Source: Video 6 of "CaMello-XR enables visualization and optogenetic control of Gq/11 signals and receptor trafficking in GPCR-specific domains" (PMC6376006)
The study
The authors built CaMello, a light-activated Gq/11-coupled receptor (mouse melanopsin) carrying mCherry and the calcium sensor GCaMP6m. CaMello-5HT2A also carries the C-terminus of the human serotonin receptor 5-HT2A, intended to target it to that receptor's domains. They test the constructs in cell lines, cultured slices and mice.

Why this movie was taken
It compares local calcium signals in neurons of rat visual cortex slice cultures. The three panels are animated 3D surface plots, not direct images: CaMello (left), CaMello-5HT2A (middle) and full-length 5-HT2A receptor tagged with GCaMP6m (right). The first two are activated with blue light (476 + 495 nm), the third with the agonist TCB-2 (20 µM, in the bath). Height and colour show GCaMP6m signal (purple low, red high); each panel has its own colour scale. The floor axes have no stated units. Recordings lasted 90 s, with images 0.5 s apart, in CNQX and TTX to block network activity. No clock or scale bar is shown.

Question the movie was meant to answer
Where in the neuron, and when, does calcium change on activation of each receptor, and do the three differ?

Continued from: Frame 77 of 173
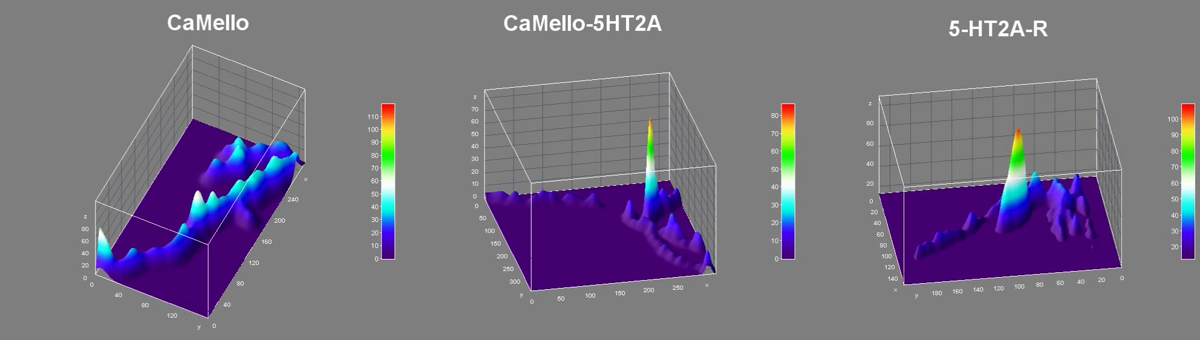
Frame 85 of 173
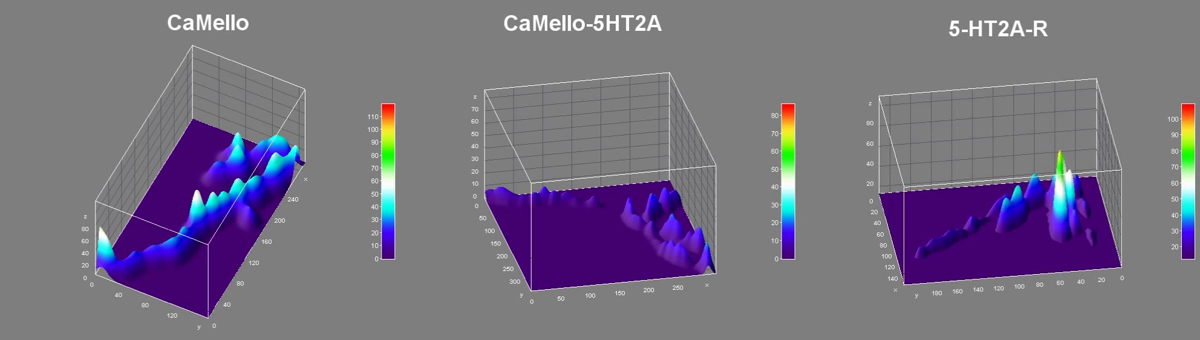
The 5-HT2A-R neuron shifts its calcium release back to the side away from the thin process. The tall peak beside the process holds for about a second, then declines as a shoulder on its process side, farther out along the same dendrite, grows to match it, so release moves briefly within that domain. Just before the two summits draw level, the far side, on a separate dendrite, leaps from low mounds to well above mid-scale in one step. The paired summits then fall to low levels over about 2 s, while the far site stays high and a flank beside it rises. The mound between the domains never surges, so separately timed IP3-receptor release fits better than a continuous wave, though a fast wave or calcium entry remains possible.

CaMello-5HT2A's narrow peak briefly lifts its immediate neighbour, then clears within about 2 s, and nothing replaces it. That fast fall supports my view that the tall hotspot's long shelf reflected continuing release or entry, not just GCaMP6m decay.

CaMello keeps its plateau without a lasting change in any domain.

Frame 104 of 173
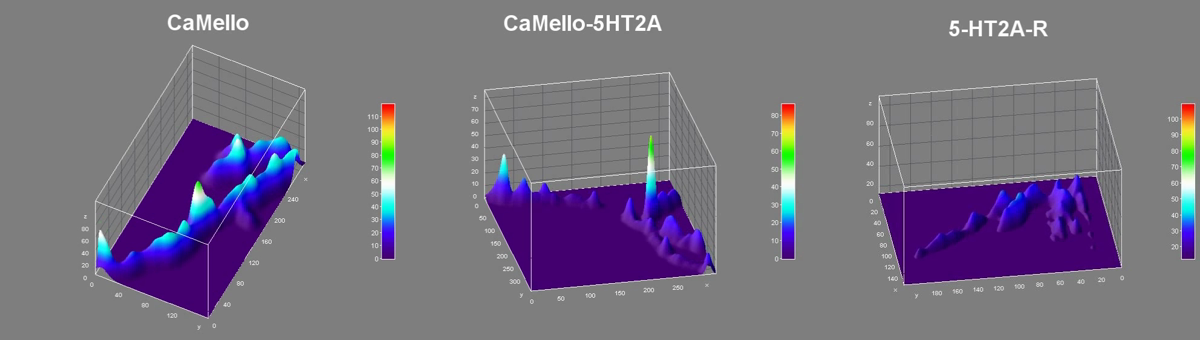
CaMello-5HT2A breaks about 10 s of quiet with release at two distant sites that appear within the same half second or so. One narrow peak again rises well above mid-scale at the recurring spot on the cluster's rear neurite, and a smaller peak, with a slight lift in the mound beside it, appears at the row's end away from the cluster. The rest of the row stays low, and the companion recording shows the cell body unchanged, so a relayed wave is unlikely. Chance timing of two recovered IP3-receptor sites is possible, but so is a shared trigger, such as a rise in IP3 or membrane depolarisation that opens calcium channels.

In 5-HT2A-R, the far site stays high for about 3 s while its flank falls first and the peak narrows, then collapses within about 1 s. No other domain takes over for about 6 s, so release does not always pass between domains.

CaMello keeps its plateau, and the usually low middle of its long dendrite now lifts: one stretch rises by roughly half over about 1 s near frame 97 and stays raised to the end of the interval. This is a genuine local event riding on sustained calcium, probably release from a store that had contributed little so far, or calcium entry. The tallest crest's rapid up-and-down changes are only jitter.

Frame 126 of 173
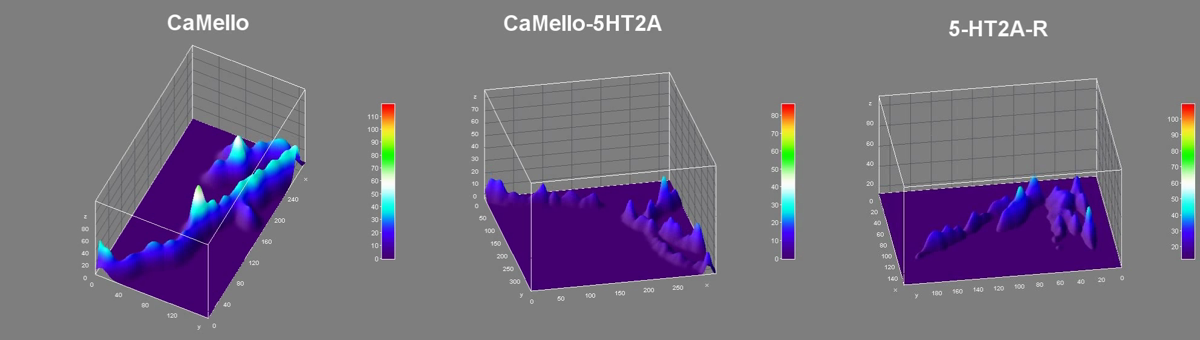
CaMello-5HT2A's two distant release sites both recruit their neighbours before clearing. Over about 2 s, calcium at the row's end grows from a narrow peak into a broad dome above mid-scale. In the cluster, a lower second summit appears beside the first, toward the trunk, and by about 2.5 s it stands taller as the first falls. That handover repeats the direction of the first wave on this neurite and fits IP3 receptors triggering adjacent ones as the first site inactivates or depletes its local store. Both sites are nearly back to low mounds by about 5.5 s, and no strong event follows. Their overlapping rise and fall keeps a shared trigger plausible, but the quiet stretches of row and cell body between them still argue against a relayed wave.

In 5-HT2A-R, a narrow peak on a separate dendrite reaches about mid-scale at the edge away from the thin process, after about 15 s of quiet in all, then largely clears within 2 s. Nothing nearer the process takes over.

CaMello's plateau persists. The lift in the middle of the dendrite fades within the first 2 s. The isolated end later falls by about a quarter and holds there for about 3–4 s, still well above its starting level before light took effect; this lasts long enough to be a real local drop, while the crests show only jitter.

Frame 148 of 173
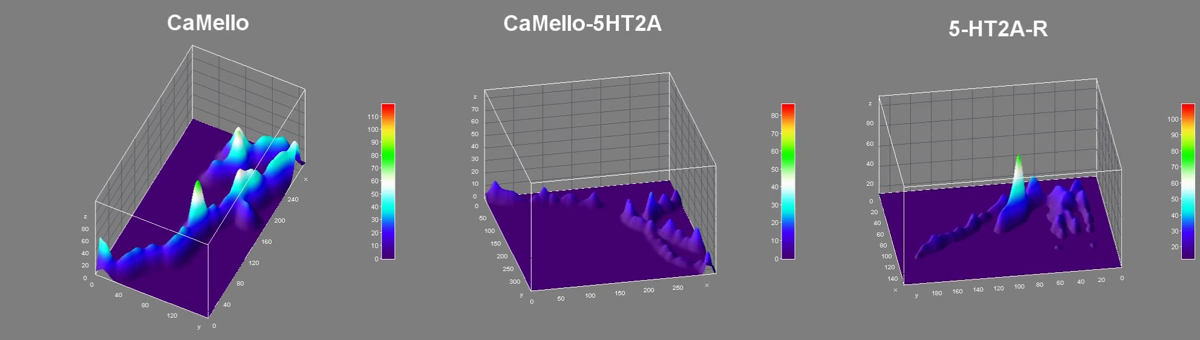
The 5-HT2A-R neuron revives release at the domain adjoining its thin process after more than 7 s with only weak activity. Calcium jumps to just below mid-scale within about half a second, sags over about 1.5 s, then rises higher in one step, while the process and opposite side stay low. Recovery of a local store and its IP3 receptors remains the probable cause, although calcium entry could contribute.

CaMello-5HT2A releases calcium again at the recurring spot on the cluster's rear neurite: a narrow peak approaches the top of the scale within about 1 s, drops to mid-scale about 1 s later, then clears. The row's far end had lifted slightly but subsided before this peak and does not join it. The two sites can therefore fire separately, weakening the case for a shared trigger.

CaMello's plateau persists. Its isolated end recovers to its earlier level and stays there for about 5 s before varying within its usual range, so its earlier drop was not lasting run-down. The tallest crest and far stretch jitter from image to image, which does not show separate release cycles.

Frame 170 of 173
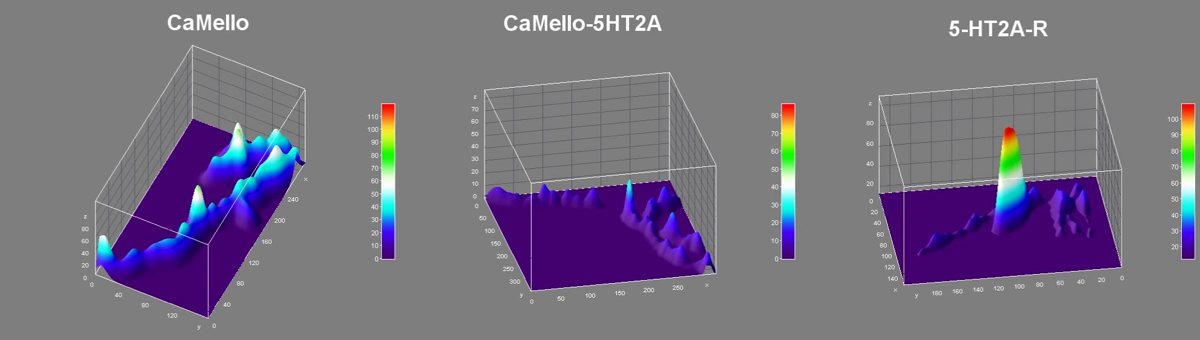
The 5-HT2A-R neuron ends a lull with one of its strongest calcium surges, from the same domain beside the thin process. The earlier peak there clears to a small residual summit over about 3.5 s. The opposite side rises weakly within the next 1–2 s and fades within about 2 s, then the neuron stays quiet. Later the domain shoots to the top of the scale with a broad base, tallest on its outer side, while the process and opposite side stay low. More IP3 receptors in that stretch have probably recovered and opened together, though calcium entry could add. So late in the recording this neuron shows no lasting desensitisation.

CaMello-5HT2A stays quiet for roughly 10 s, then gives a narrow, smaller peak at a different place from its recurring one: on the front dendrite close to the cell body, where the soma-side flank of the large wave had fired at about 14–17 s. The rear-neurite spot and the row do not join, so this site too can fire alone.

CaMello keeps its plateau to this point, with no change in any domain that outlasts its image-to-image jitter.

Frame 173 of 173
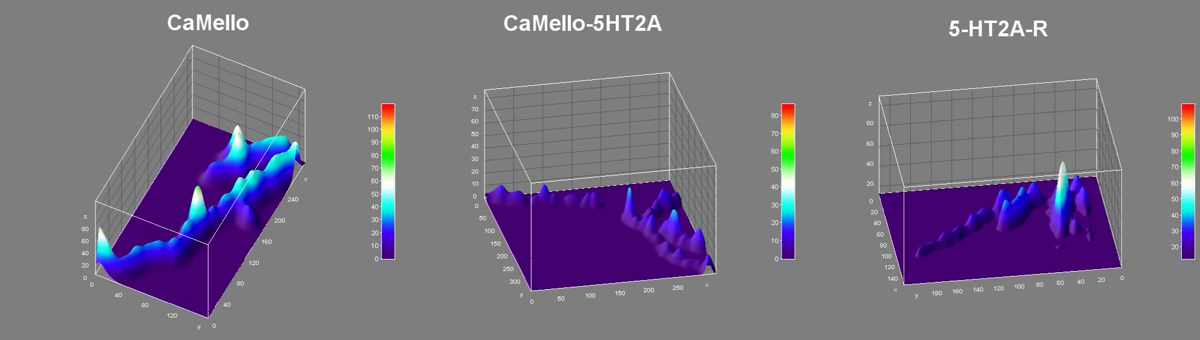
The 5-HT2A-R neuron shuts down its strong release beside the thin process and hands activity to the opposite side. The tall peak falls by roughly half within about 1 s, leaving two summits, then sinks to low mounds. That is probably near the speed of GCaMP6m's own decay, so release seems to stop abruptly. The opposite side lifts slightly, surges to mid-scale half a second later and mostly holds. The mound between stays low, favouring separately timed IP3-receptor sites, though a fast wave or calcium entry remains possible.

CaMello keeps its plateau with small local changes, and CaMello-5HT2A's narrow peak stays small without recruiting the row.

Over the recording, CaMello shows sustained, widespread calcium, while CaMello-5HT2A and 5-HT2A-R share discrete, recurring local events. The 5-HT2A tail may impose that pattern, but one neuron per construct, different activation and separate scales prevent a firm conclusion.

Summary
Gq/11-coupled receptors normally drive phospholipase C-β to make IP3, which releases calcium from the endoplasmic reticulum; pumps then clear it. The movie shows only calcium near the tagged receptors, so IP3-receptor release is the probable source, with calcium entry possible. Times assume one image per 0.5 s; a few plots are repeated. The companion recordings of the same cells (Supplementary Videos 3–5) show that the plots cover selected dendrites and leave out the cell bodies.

CaMello rises from low signal at about 1.5–2.5 s (frames 4–6), peaks unevenly over the whole plotted dendrite and its side branch within a few seconds, then declines partway and stays above its start until 86 s. Most rapid changes in its crests are image-to-image jitter; a lift in mid-dendrite at about 48–53 s and a drop at the distal end at about 60–63 s last long enough to be real. CaMello-5HT2A responds later, at about 6–7 s, in hotspots. They start at the outer part of one dendrite, recruit sites nearer the cell body, travel along a second neurite toward a thick trunk, and then spread along a third dendrite, mostly outward, until about 20 s. Sparse events separated by quiet seconds follow. 5-HT2A-R is active in the distal part of one dendrite from the first usable plot, shifts inward along it, weakens from about 8 s, then fires strongly again near 33–45 s and 84 s, often switching between separate dendrites. Local recovery of stores and IP3 receptors probably sets these cycles.

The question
The movie answers partly. Calcium differs in place and timing: CaMello is widespread and sustained (frames 6, 14, 85, 173), while CaMello-5HT2A gives staggered and then local, recurring events (14, 32, 36, 104, 148), as does 5-HT2A-R (2–6, 77, 85, 170–173). The companion recordings sharpen this: CaMello's cell body brightens about threefold and stays high, whereas the cell bodies of the other two neurons do not change visibly while their dendrites fire. In Supplementary Video 4, about half of CaMello-5HT2A's neurite area is active together at about 11–16 s, so its early response is not confined to a few spots, but it falls to a few percent later; most of CaMello's neurites stay raised. CaMello-5HT2A therefore resembles the full-length receptor more than it resembles CaMello, as expected if the 5-HT2A tail restricts signalling. It does not establish this: there is one neuron per construct, light and TCB-2 are different stimuli, scales differ, and stimulus onsets are unmarked. Receptor location, response latency and spontaneous activity cannot be determined. The 5-HT2A-R plot in frame 1 is a stray copy of frame 12, and Supplementary Video 5 is already active in its first image, so this neuron lacks a baseline.

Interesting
1. CaMello-5HT2A repeatedly fires at one spot on its rear cluster neurite (about 7, 38, 51 and 70 s), a fixed release site with a recovery period of roughly 14–31 s. The events at about 13 and 84 s belong to a different dendrite, near the cell body. Recurrence is clear, mechanism uncertain. Block IP3 receptors or deplete stores with thapsigargin, remove external calcium separately, and label IP3 receptors.

2. CaMello-5HT2A's tall cluster hotspot falls to about half and holds there for about 4 s, yet narrow peaks clear within about 2 s. Release or entry probably outlasts the first peak; moderate confidence. Compare decays with and without external calcium, and use a faster sensor.

3. The cell body responds only with CaMello, although waves in CaMello-5HT2A come close to it. The 5-HT2A tail may keep signalling in dendrites, or the bright resting signal in the other two cell bodies may hide a small rise. The difference is clear in these three cells, its cause is not. Use a separate cytosolic sensor of another colour, map receptor with mCherry, and repeat in more neurons.

